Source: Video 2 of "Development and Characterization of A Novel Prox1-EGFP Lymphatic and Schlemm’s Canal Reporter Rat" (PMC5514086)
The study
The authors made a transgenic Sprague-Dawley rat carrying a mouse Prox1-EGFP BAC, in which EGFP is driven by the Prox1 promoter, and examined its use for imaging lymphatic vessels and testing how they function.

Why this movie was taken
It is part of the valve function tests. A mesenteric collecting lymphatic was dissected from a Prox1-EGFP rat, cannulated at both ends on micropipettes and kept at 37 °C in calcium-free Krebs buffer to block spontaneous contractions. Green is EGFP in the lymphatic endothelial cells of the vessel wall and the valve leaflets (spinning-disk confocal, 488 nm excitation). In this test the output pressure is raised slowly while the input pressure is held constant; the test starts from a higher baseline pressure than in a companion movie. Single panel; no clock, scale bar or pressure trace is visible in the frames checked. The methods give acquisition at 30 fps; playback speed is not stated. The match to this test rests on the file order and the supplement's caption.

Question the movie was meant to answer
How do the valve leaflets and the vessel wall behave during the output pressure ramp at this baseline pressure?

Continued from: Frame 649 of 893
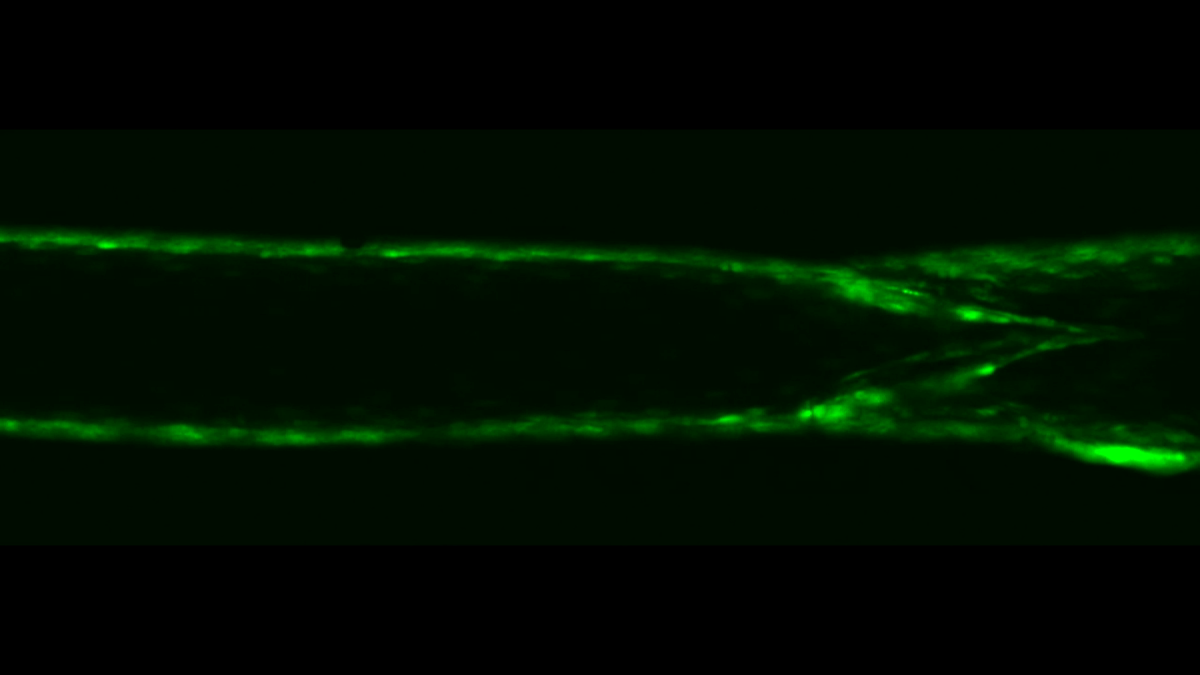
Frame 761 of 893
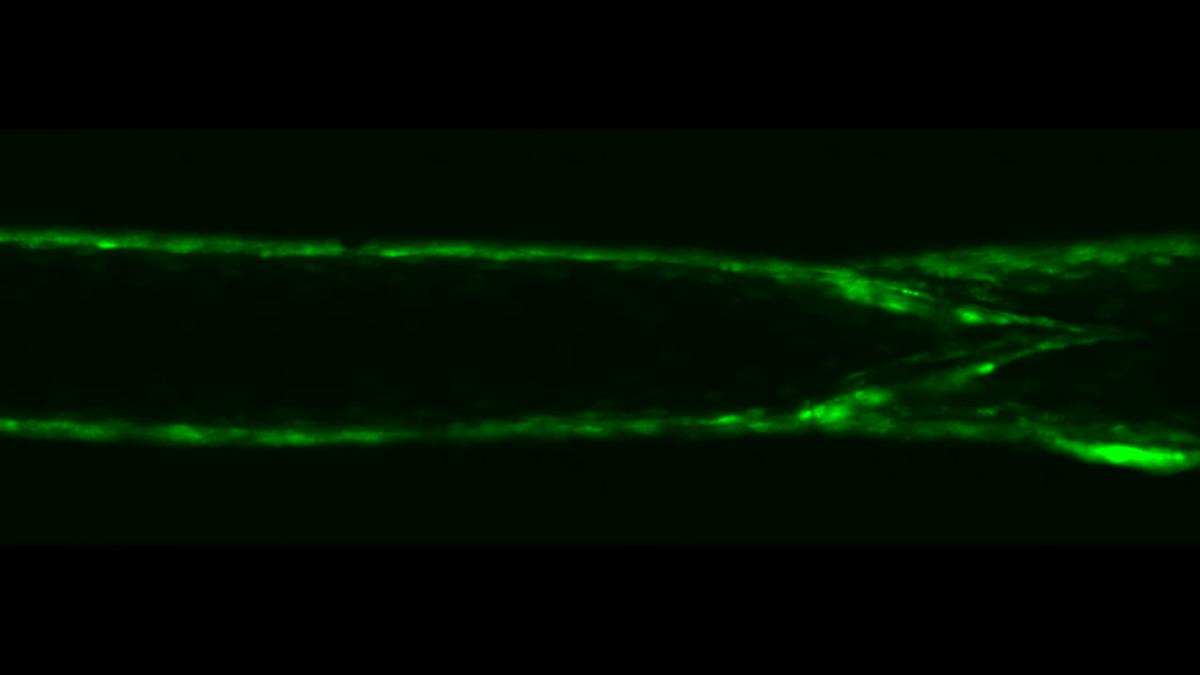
The valve overshoots, rebounds and then rests in its open funnel after the third reopening. The bright endothelial cells midway along the leaflets first part a little further, to about a tenth beyond their resting spacing. They then draw together by about a fifth from that peak within a dozen frames, part again, and hold almost constant spacing for the rest of the interval. The leaflet opposite the bright sinus patch moves more in both directions, and its belly briefly sags toward the lumen at the dip.

The same overshoot and dip, at nearly the same delay, followed the first two reopenings, so a one-off disturbance can be set aside. The sinus wall traces the same course: it narrows as the leaflets overshoot, widens slightly as they dip, and settles with them. Outlet pressure therefore probably undershoots when released, then rebounds before the control system steadies. Leaflet ringing alone is unlikely, because it would not move the sinus wall in step and viscous drag should damp so thin a membrane.

The final spacing matches the resting one, the tips and bases hold, and the sinus rests within half a percent of its first width, so three loadings have left little lasting stretch. Nothing suggests contraction or a fourth closure.

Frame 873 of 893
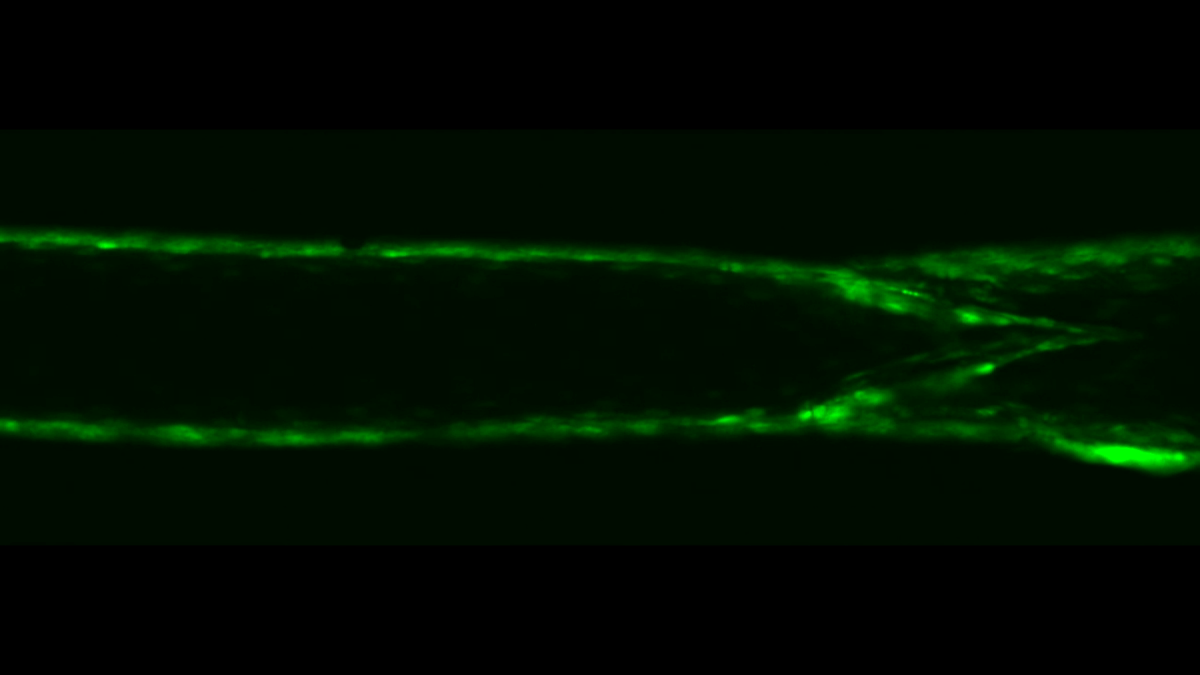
The valve stays at rest in its open funnel, with no visible change. The bright endothelial cells midway along the leaflets keep their spacing throughout, and the tips, bases, sinus wall and upstream wall hold position, apart from a very slight shift of the whole vessel.

This rest has now lasted about four times as long as the pauses of 50 to 60 frames between each release and the next inward movement of the leaflets. The leaflets therefore show no rhythm of their own, which supports the reading that each closure was imposed by outlet pressure and that the calcium-free buffer has silenced the muscle. The sinus wall, which widened from the start of each earlier ramp, does not widen now, so a new ramp is probably not under way.

The steady shape also shows no delayed creep after three loadings, as expected of largely elastic leaflets and wall. Whether fluid passes between the tips remains unresolved in this plane.

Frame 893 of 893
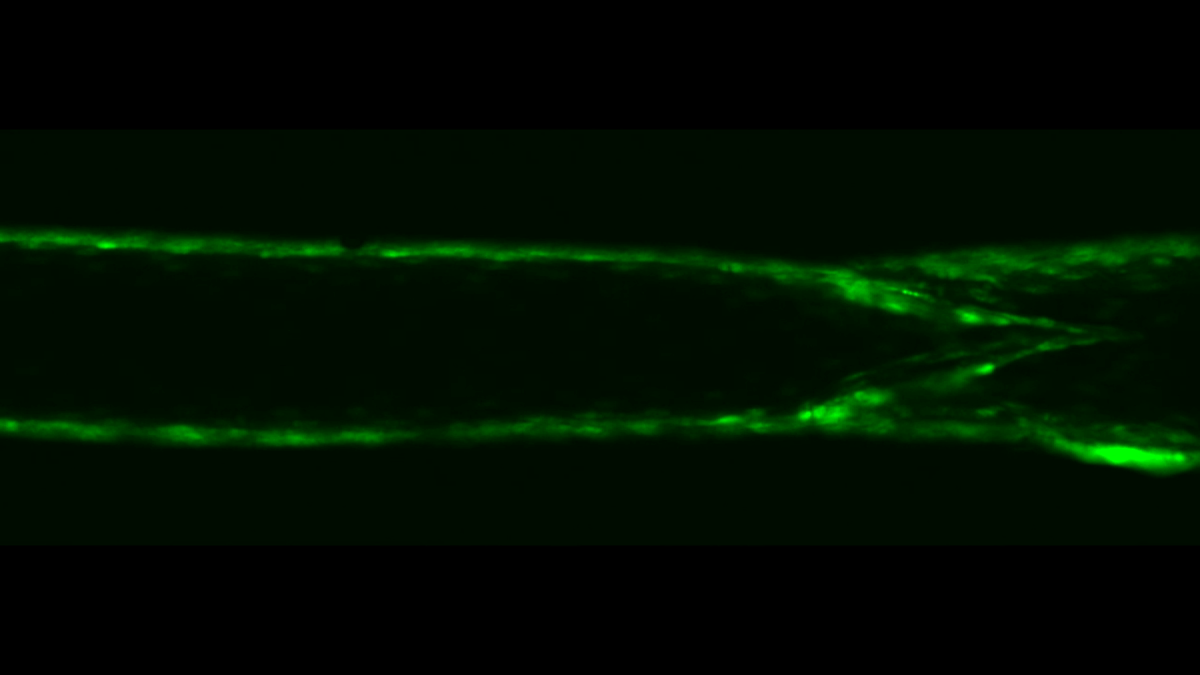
The valve ends the movie at rest in its open funnel, with no visible change: the paired bright endothelial cells keep their spacing, and the tips, bases, sinus wall and upstream wall hold position. The pressures on its two sides are therefore probably steady, with no further closing load reaching the leaflets.

Across the movie, three closures and three reopenings ran in the same order. In each, the leaflets and the sinus wall began to respond together, the leaflets moving much farther; the sinus went on stretching behind the shut valve, by six to eight percent, and recoiled just before the leaflets parted. The upstream wall kept its diameter to within about half a percent. This supports a passive, largely elastic valve that can hold two pressures apart at this baseline. The closing pressure, the completeness of the seal and the size of the resting opening remain unknown without a pressure trace or views outside this plane.

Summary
A bicuspid valve in this lymphatic works as a passive check: compliant endothelial leaflets, anchored to the wall, shut when outlet pressure exceeds inlet pressure. Prox1-EGFP marks leaflets and wall. The leaflets began as a tapered funnel with nearly touching tips (frame 1). They closed three times, moving inward slowly from about frames 80, 280 and 495, then fast, and were nearly shut by about 165, 353 and 571. Each time the middle portions met and the bellies then bulged toward the inlet, while tips and bases barely moved. The downstream sinus began to widen with the leaflets in every cycle and went on widening behind the shut valve, to six to eight percent above rest (near 201, 419 and 633), then recoiled as load probably fell. Reopening was quick, near 215, 435 and 647. The leaflets overshot, dipped once and returned to almost the same funnel, where they stayed from about 690 to 893. The upstream wall kept its diameter to within about half a percent, with no visible contraction. Pressure changes are inferred from the protocol and tissue movement.

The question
The movie answers this partly. The leaflets and sinus wall respond to each ramp together, but the leaflets move far more; they bulge toward the inlet without everting, and recover after each of three closures (compare frames 1, 429, 643 and 893). While the valve is still open the upstream wall widens very slightly, then gives this back as the leaflets meet (113 to 165), and it stays steady while the sinus stretches. That suggests the closed valve separates two pressures, since a leaking valve would let the upstream vessel widen (PMC8931217). Reopening (215, 435, 647) shows that the leaflets do not stick. The movie cannot give the closing pressure, baseline pressure or leak rate, because no pressure trace is visible and one optical section cannot prove a seal. Which baseline this is also remains doubtful. What appears to be the same segment is about 14% wider in the paper's third movie, which shows three similar closures, while its first movie shows a contracting vessel. This may therefore be the lower-pressure test, despite the file order.

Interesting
1. The leaflets close over tens of frames but separate within a few, about five times faster at peak. The sinus suggests why: it widens over 120 to 145 frames and recoils in about 20, so outlet pressure was probably dropped quickly. The leaflets open at a slightly wider sinus than they close at, but a wall lagging behind a fast pressure drop would look the same, so true hysteresis is unproven. Symmetric up and down ramps with synchronized pressure recordings would decide.

2. After all three reopenings, the leaflets overshoot, narrow briefly, then part again (about 221 to 255, 441 to 475, 653 to 690). The sinus narrows and re-widens in step, so an undershoot and rebound of outlet pressure is much likelier than leaflet ringing. Pressure measured on both sides of the valve, with different release rates, would test this.

3. One sinus wall carries an especially bright EGFP patch that stretches and recoils with its wall. It could mark high Prox1 promoter activity, perhaps linked to local flow, or merely overlapping cells in the section. The brightness is clear, but its meaning is a guess. Three-dimensional stacks, Prox1 and nuclear staining, and comparison across many valves would decide; cultured vessels under controlled flow could test the link to shear.

